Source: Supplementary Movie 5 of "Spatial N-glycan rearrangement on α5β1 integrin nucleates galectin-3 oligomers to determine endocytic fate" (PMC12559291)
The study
The authors compare how the inactive (bent-closed) and active (extended, ligand-bound) forms of the cell adhesion protein α5β1 integrin are taken up by cultured human cells, using antibodies specific for each form, and test the roles of galectin-3 and clathrin.

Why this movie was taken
It follows the inactive form together with AP2, an adapter protein of the clathrin pathway. Living human RPE-1 cells, genome-edited to make GFP-tagged AP2 (green), were dipped for 2 min in Cy3-labelled mAb13 antibody, which binds inactive integrin (red), washed, and filmed at 27 °C by lattice light sheet microscopy. No other treatment is stated. Colours are inferred from the labels. The movie is a 2D side view of one cell slice; 60-plane volumes were acquired every 1.56 s. The clock runs from 00:00 to 02:01 (read as min:s). Two insets enlarge two small boxed regions chosen by the authors; circles mark the spots of interest. Text covers part of the opening image. Scale bar 10 µm.

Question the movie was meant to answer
Do individual mAb13 spots carry AP2 signal or not, and how do they behave over time?

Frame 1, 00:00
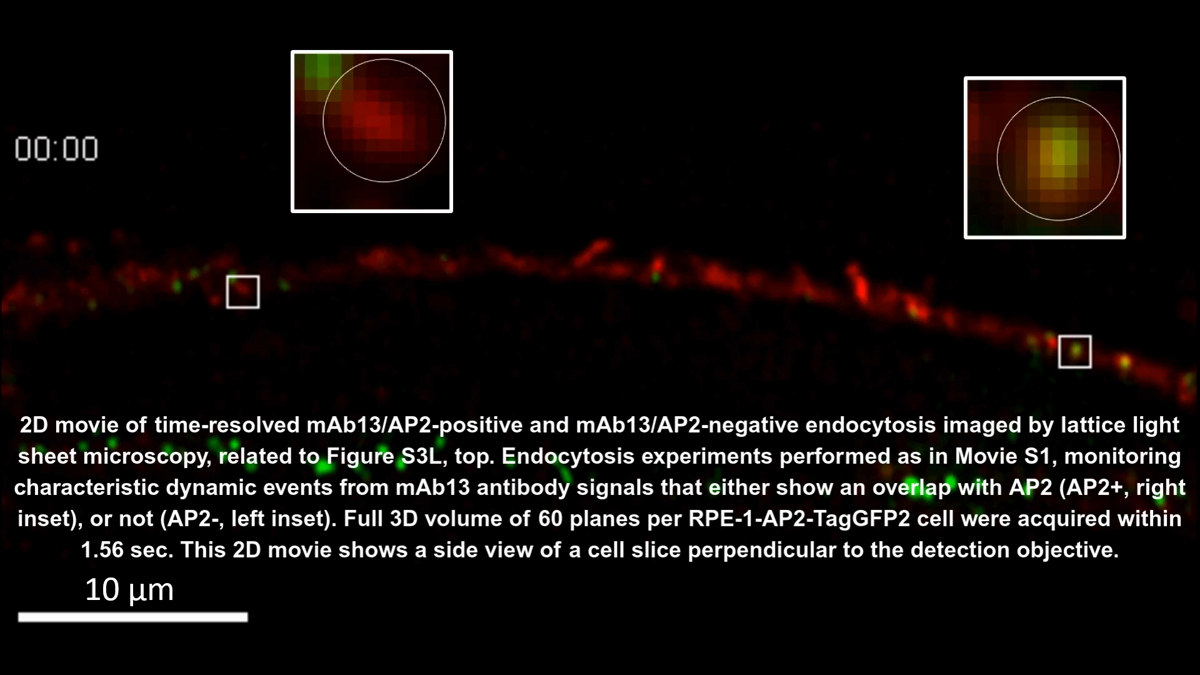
Α5β1 integrin is the cell's main fibronectin receptor, and it switches between a bent-closed inactive form and an extended, ligand-bound form. The cell continually internalises and recycles it. In the clathrin route, AP2 binds PIP2 and cargo tails at the inner face of the plasma membrane and recruits clathrin; a coated pit typically matures in tens of seconds to a couple of minutes, and AP2 leaves around scission. Other carriers form without AP2, so the movie asks which kind of site holds inactive integrin.

After the brief antibody pulse, most labelled inactive integrin is still at the surface: mAb13 traces a nearly continuous, uneven line along what is probably the upper membrane, with short projections that are probably filopodia or small ruffles. The deep cytoplasm is almost free of bright mAb13 spots, so little uptake is evident. AP2 sits in discrete puncta on this membrane, as expected for coated pits, and in a deeper row, probably the lower membrane, where mAb13 is sparse, perhaps because antibody reaches it poorly.

The right-hand selected spot carries both signals, consistent with integrin in a coated pit. The left one carries mAb13 with AP2 only beside it. It lies about 0.7 µm beneath the middle of the membrane band, and a second AP2-free mAb13 spot lies next to it, about 1.2 µm beneath. Both could be carriers just inside the cell or surface folds. Overlap at this resolution shows proximity, not binding, and no spot can yet be called internalised.

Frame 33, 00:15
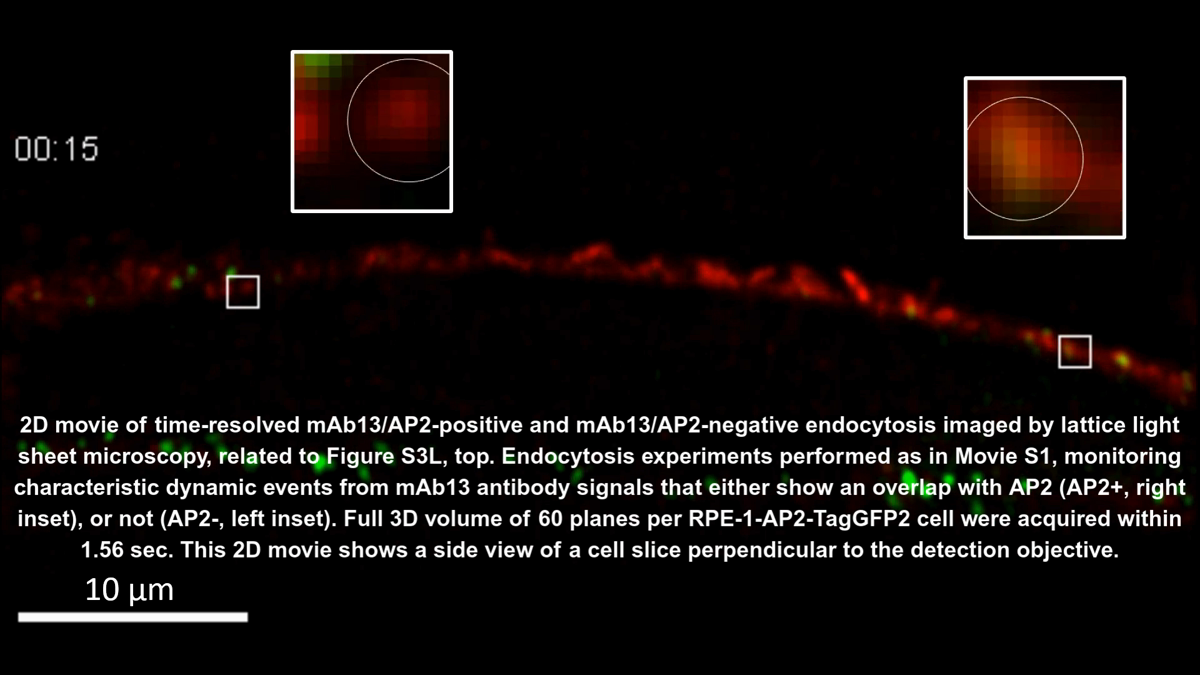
The right-hand site keeps AP2 and inactive integrin together for the full 15 s, which makes a chance crossing less likely and fits a coated pit still attached to the membrane. The balance between them shifts. AP2 is strongest at the start, loses about 40% of its signal within the first 3 s and is near half by 12 to 15 s. mAb13 rises over the same spot to a peak at 5 to 9 s, then eases but is still somewhat above its starting level at 15 s. Labelled integrin may be diffusing into a pit that is already losing coat, but membrane label and the pit shifting through the slice could look the same. The site slides about 0.3 to 0.4 µm upslope and stays in the membrane line, so there is no sign of scission.

The left mAb13 spot flickers and wanders by a few tenths of a micrometre without gaining visible AP2, while the adjacent AP2 punctum stays separate. This supports an AP2-negative integrin cluster, but not yet uptake. Nearby projections bend and change shape, probably through actin activity, and the deep cytoplasm remains nearly free of bright mAb13 spots.

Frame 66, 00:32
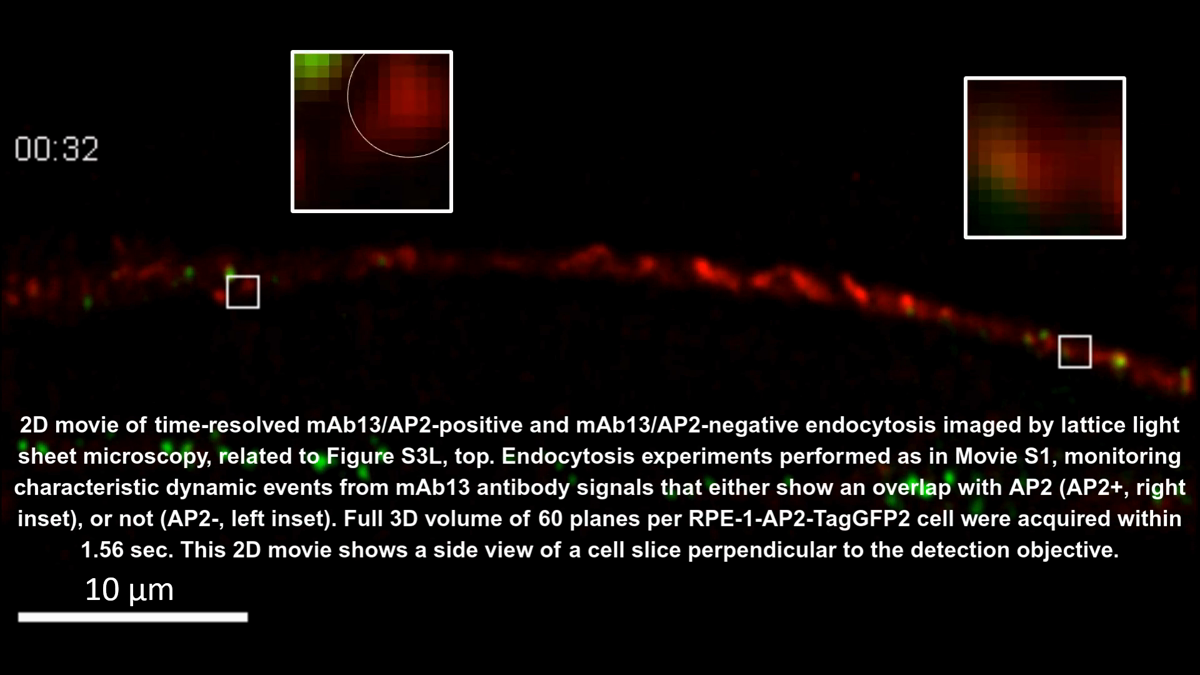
The AP2-positive site loses its concentrated integrin signal before it loses AP2. mAb13 is compact over AP2 in most volumes up to 22 s, fades at 23 s, where the authors' circle ends, and at 25 s the AP2 spot stands almost without it. AP2 holds roughly its 16 s level until about 25 s and only then weakens slowly, with a faint mixed spot back at 32 s. If a vesicle had pinched off and left the slice, AP2 and cargo would be expected to disappear together, so an abortive pit or integrin diffusing away fits better, though departure of a vesicle from a site that kept some coat is not excluded. AP2 also ends about 0.25 µm on the cytoplasmic side of the mAb13 line, which could mean inward bending but is near the resolution limit. No mAb13 spot is seen moving inward, so uptake is not demonstrated.

The left integrin cluster outlasts it, still shifting by only a few tenths of a micrometre while the neighbouring AP2 punctum stays separate. The deeper mAb13 spot beside it, also without AP2, brightens about twofold to 28 s and is then the brighter of the two. Some 30 s without detectable AP2 argues against a coated pit caught briefly before AP2 arrival, though not against AP2 below detection. Just beyond the right-hand site, a brighter AP2 punctum overlapping mAb13 persists throughout, so coated sites on this membrane differ in lifetime.

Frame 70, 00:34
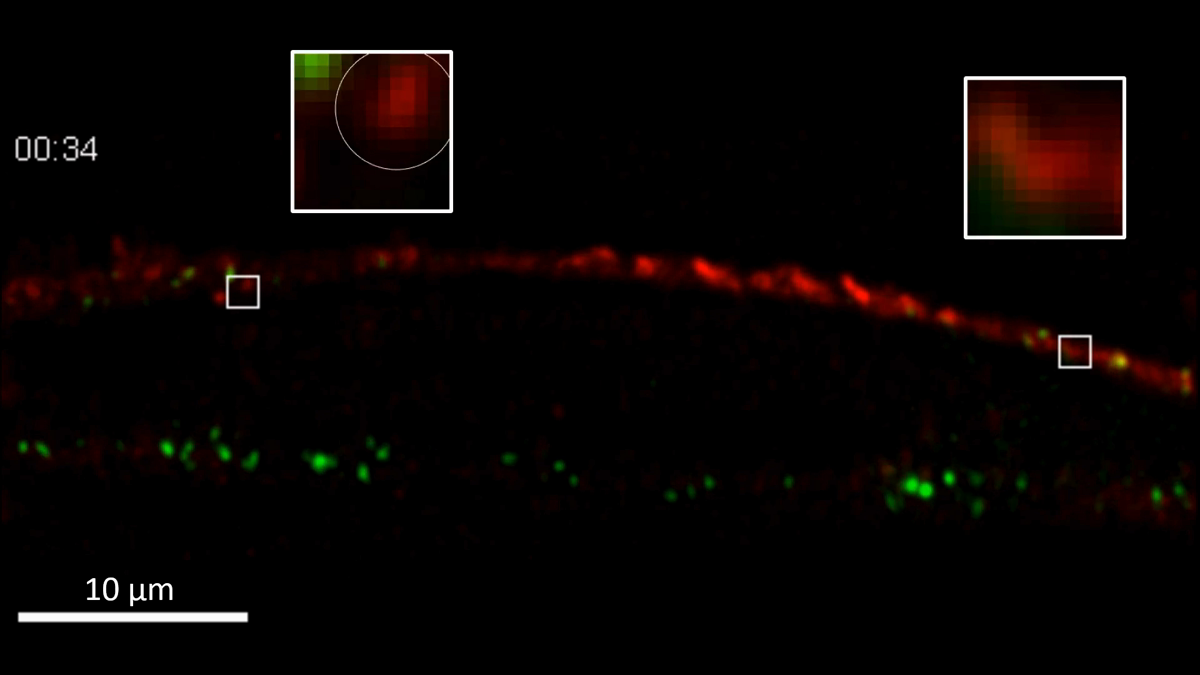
Only one volume (about 1.6 s) separates these frames, and neither selected site clearly changes. The left integrin cluster still carries mAb13 without visible AP2, with the AP2 punctum beside it. At the former AP2-positive site, mAb13 is an irregular patch continuous with the membrane label and AP2 is weak, so this looks more like surface integrin passing through than a new pit.

With the caption gone, the lower membrane is in clear view. It holds many bright, unevenly clustered AP2 puncta, probably coated pits or longer-lived clathrin plaques, with only faint, diffuse mAb13 around them. Most AP2 sites there therefore lack detectable labelled integrin, as expected if they carry other cargo, but poor antibody access or integrin held there in its active form would look the same. The newly exposed cytoplasm also lacks bright mAb13 spots, so about half a minute into filming, uptake into the cell interior remains undetected in this slice.

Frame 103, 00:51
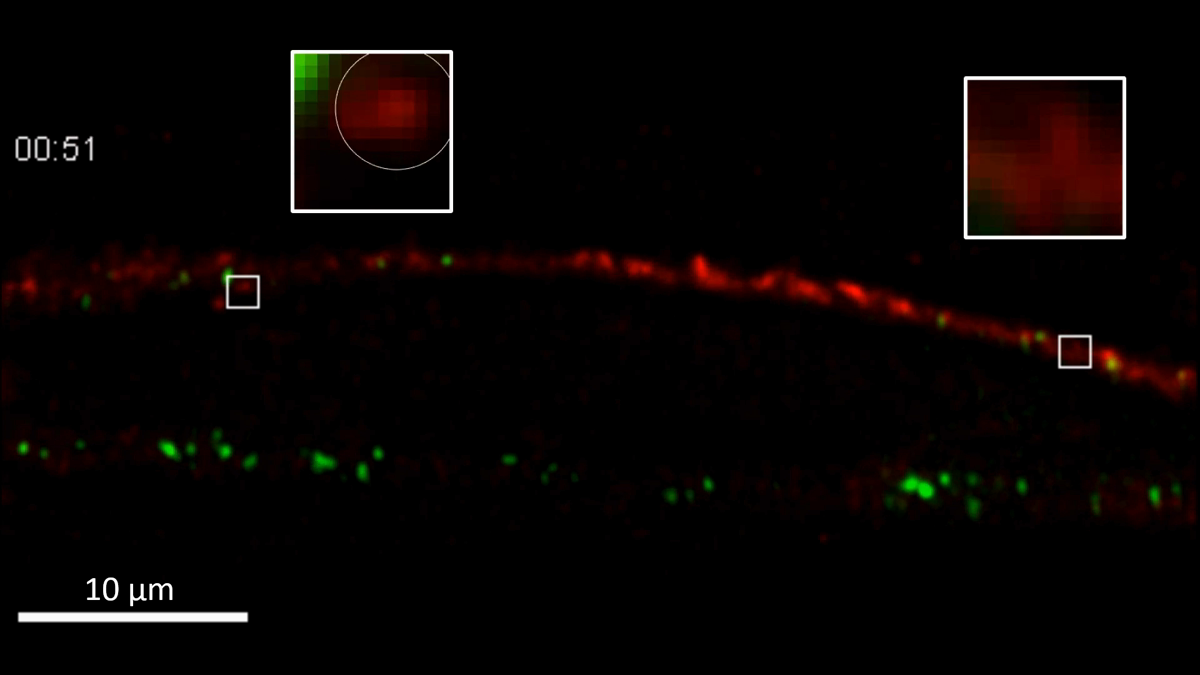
The left inactive-integrin cluster remains a distinct spot without detectable AP2 for the whole interval, now about 50 s in total. It flickers, brightest near 37 and 45 s, and wanders by only a few tenths of a micrometre while the AP2 punctum stays beside it. That strengthens the case for an AP2-independent cluster, but without inward movement it could still be on the surface. At the former AP2-positive site, the weak AP2 at the inner edge of the membrane fades out by about 47 s. mAb13 gathers briefly into a compact patch at 40 to 43 s, away from the remaining AP2, then spreads again, and no double-positive spot re-forms.

Elsewhere on the upper membrane, AP2 sites turn over independently of integrin. Well upslope of the right-hand site, one AP2 punctum fades by about 48 s while mAb13 remains; at its neighbour, mAb13 weakens by about 45 s while AP2 persists. Near the crest of the cell, AP2 appears from about 43 s as faint dots and gathers into one bright punctum by 51 s, with mAb13 no higher there than in the membrane around it. This is probably a newly assembling pit without concentrated labelled integrin. Much of the overlap here may therefore be surface integrin passing pits rather than stable capture. From about 45 s a mAb13 spot shows on and off about 4 µm beneath the upper membrane at the image edge, possibly an internal carrier of unseen origin. The brightest lower-membrane AP2 clusters persist, as plaques or long-lived pits would.

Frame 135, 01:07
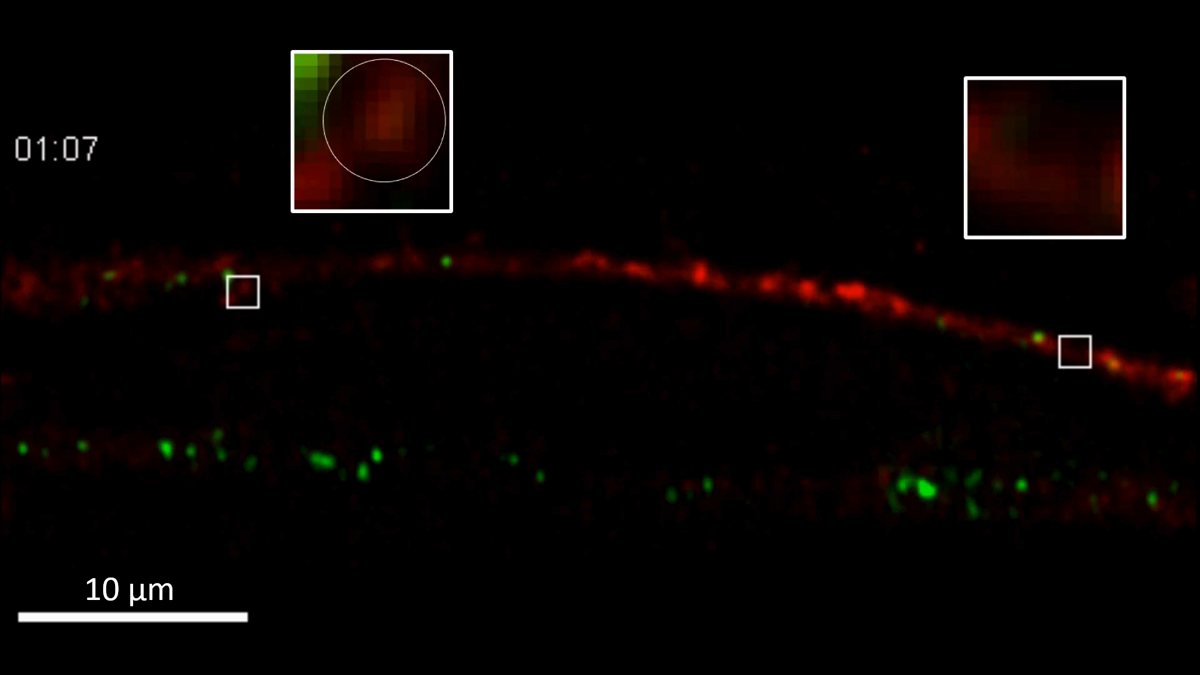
The left inactive-integrin cluster remains separate from the neighbouring coated site, now for about 67 s. Its mAb13 signal is brightest near 54 and 60 s and dimmer at 67 s. A faint trace of AP2 may overlap it in the last frame, but this is too weak to call recruitment. The deeper mAb13 spot that has accompanied it since the start nearly fades at 54 to 57 s, then brightens and comes closer, to about 0.8 µm, from 62 s. The cluster still shows no clear inward movement. Its persistence fits a stable surface cluster as well as a slow AP2-independent carrier.

The crest pit brightens to a peak near 62 s while mAb13 over it stays at membrane level, so a coat can build up without gathering labelled integrin. The pit about 1.5 µm upslope of the right-hand site, present since the start as one of a pair, behaves differently: its AP2 rises about 1.6-fold between 51 and 67 s, and mAb13 over it rises too, from about the level of nearby membrane to about 1.6 times it. This fits a pit still adding coat while integrin joins it. Its weaker companion sinks to near background from about 62 s. Downslope, the long-lived double-positive site loses about half its AP2 while mAb13 stays, through coat loss or drift out of the slice. The right-hand selected site stays diffuse.

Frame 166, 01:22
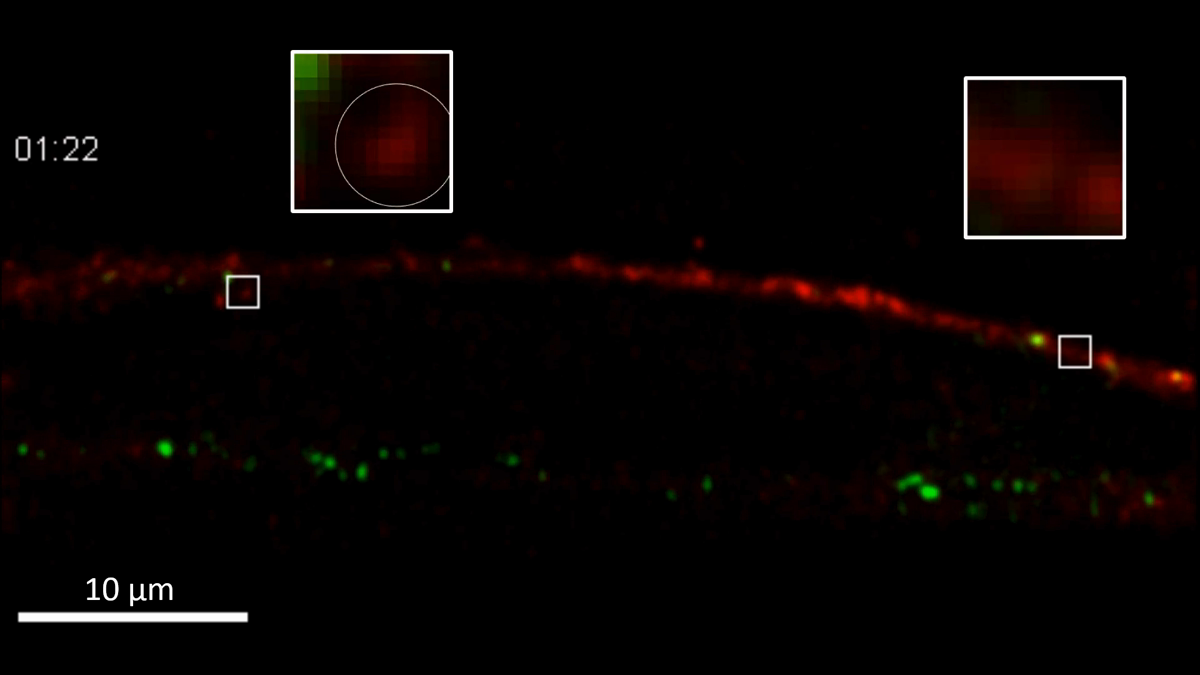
The left inactive-integrin cluster shifts about 0.3 µm deeper. Its depth beneath the middle of the membrane band steps from about 0.75 to about 1.05 µm between 67 and 68 s and stays there, while the membrane band and the adjacent AP2 punctum hold their places. The cluster almost disappears at 71 s, returns by 74 s and persists to 82 s without AP2; the faint AP2 trace at 67 s was not sustained. A short inward hop of an AP2-free carrier would look like this, but so would one cluster being replaced by another as they move through the slice.

The pit upslope of the right-hand site gains more AP2 and keeps mAb13 at up to twice the level of nearby membrane, strongest at about 70 to 73 s, so coat and integrin continue to be enriched together. Near the far downslope end, mAb13 rises strongly from the mid-60s and AP2 about doubles there by 79 s, another site where both accumulate, unless more membrane is turning into the slice. The crest pit falls to less than half its peak by 82 s, with no change in mAb13.

From 68 s a thin projection, probably a filopodium, carries inactive integrin more than 2 µm above the cell. It appears within about one volume, so it more likely swung into the slice than grew. It straightens and shortens, leaving only an isolated spot by 82 s. No mAb13 spot is seen moving deep into the cytoplasm.

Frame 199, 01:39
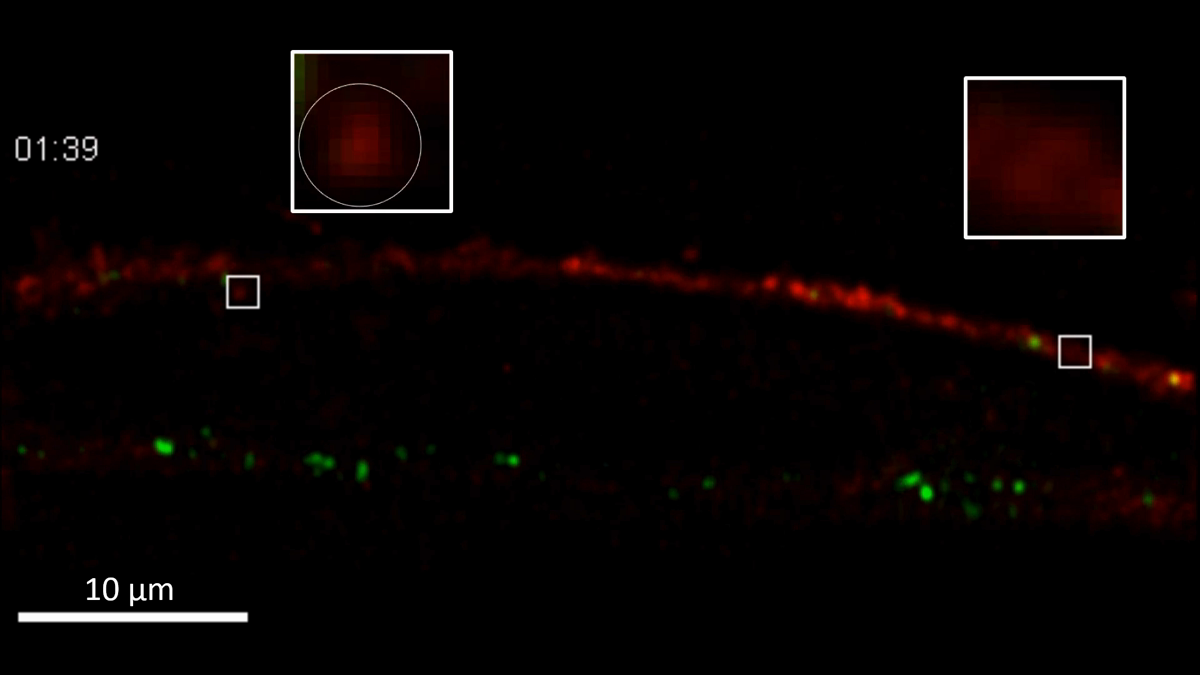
The left inactive-integrin cluster stays compact and AP2-negative to 99 s, wandering only slightly. It remains roughly 1 µm beneath the middle of the membrane band, so it may be a carrier already just inside the cell, although a surface fold could look the same. Because a cluster was there from the start, its entry was not seen, and it goes no deeper in this interval. The brighter mAb13 spot beside it fades from about 90 s to near background by 96 s, while the cluster neither brightens nor moves toward it, so that loss is more likely exit from the slice than fusion. The neighbouring AP2 punctum also dims.

The crest pit is gone by about 92 s, some 45 to 50 s after it appeared. That is close to the 62 ± 16 s of canonical coated pits on the upper surface of Swiss 3T3 cells (PMC2731173), and it passed without concentrating labelled integrin. The pit upslope of the right-hand site reaches its AP2 maximum by about 88 s and by 96 to 99 s has lost roughly a third, while mAb13 over it fluctuates without clear loss. This could be the start of uncoating or drift out of focus, but no integrin spot is seen leaving inward, so productive uptake there remains unproven. At the far downslope end, AP2 strengthens further over bright mAb13. The right-hand selected site stays diffuse.

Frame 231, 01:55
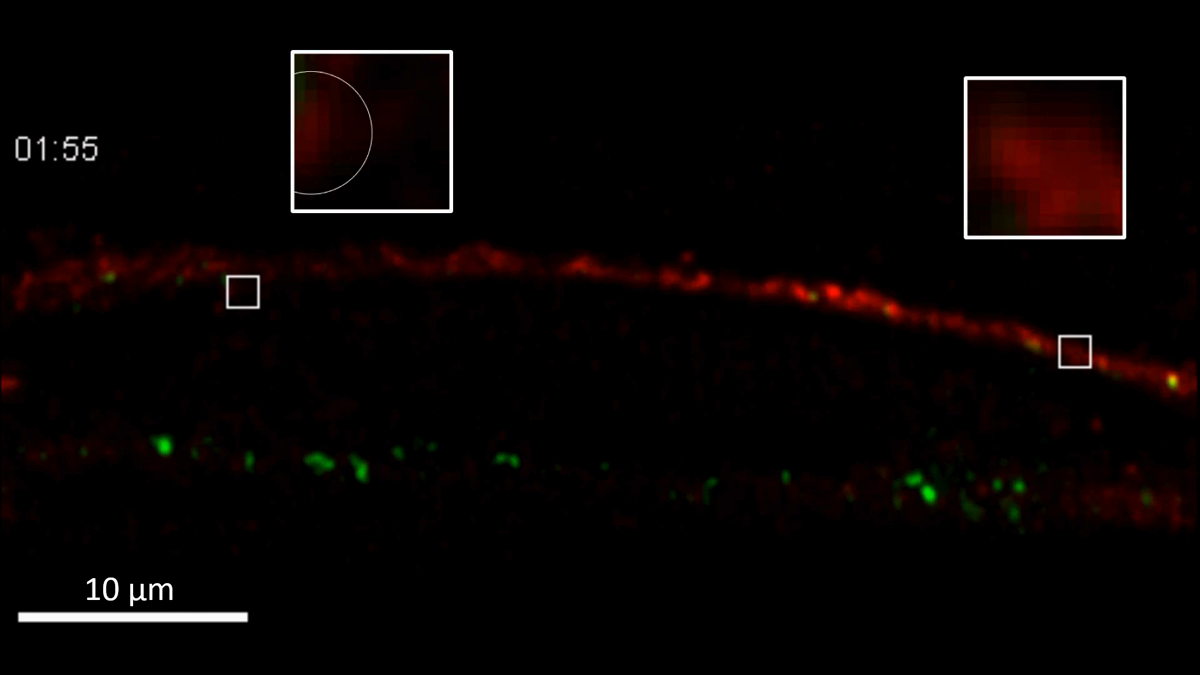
The left inactive-integrin cluster begins a small directed shift. It flickers near its old position, faintest at 104 s, and from about 109 s moves roughly 0.4 µm along the membrane toward the side where the AP2 punctum sits, reaching the edge of the boxed region by 115 s. At under 0.1 µm/s this is slower than typical microtubule transport, and it heads slightly toward the surface rather than inward. A tethered carrier or a sliding surface fold would both fit. The cluster shows no clear AP2, and the neighbouring AP2 punctum is itself nearly lost by 109 s.

The pit upslope of the right-hand site keeps losing AP2, from about three quarters of its maximum at 101 s to about a third at 115 s, while mAb13 remains. Loss of one signal without the other favours coat loss over focus drift, without visible integrin departure. Farther upslope, AP2 strengthens beside the integrin-rich patch from about 109 s, and at the far downslope end AP2 and mAb13 are now bright together, so not all coated sites are fading.

The mAb13 spot about 4 µm below the upper membrane at the image edge, seen on and off since about 45 s, brightens again from 107 s and reaches its strongest signal yet by 112 to 115 s. It could be an internal carrier, but it does not move inward and its origin is unseen.

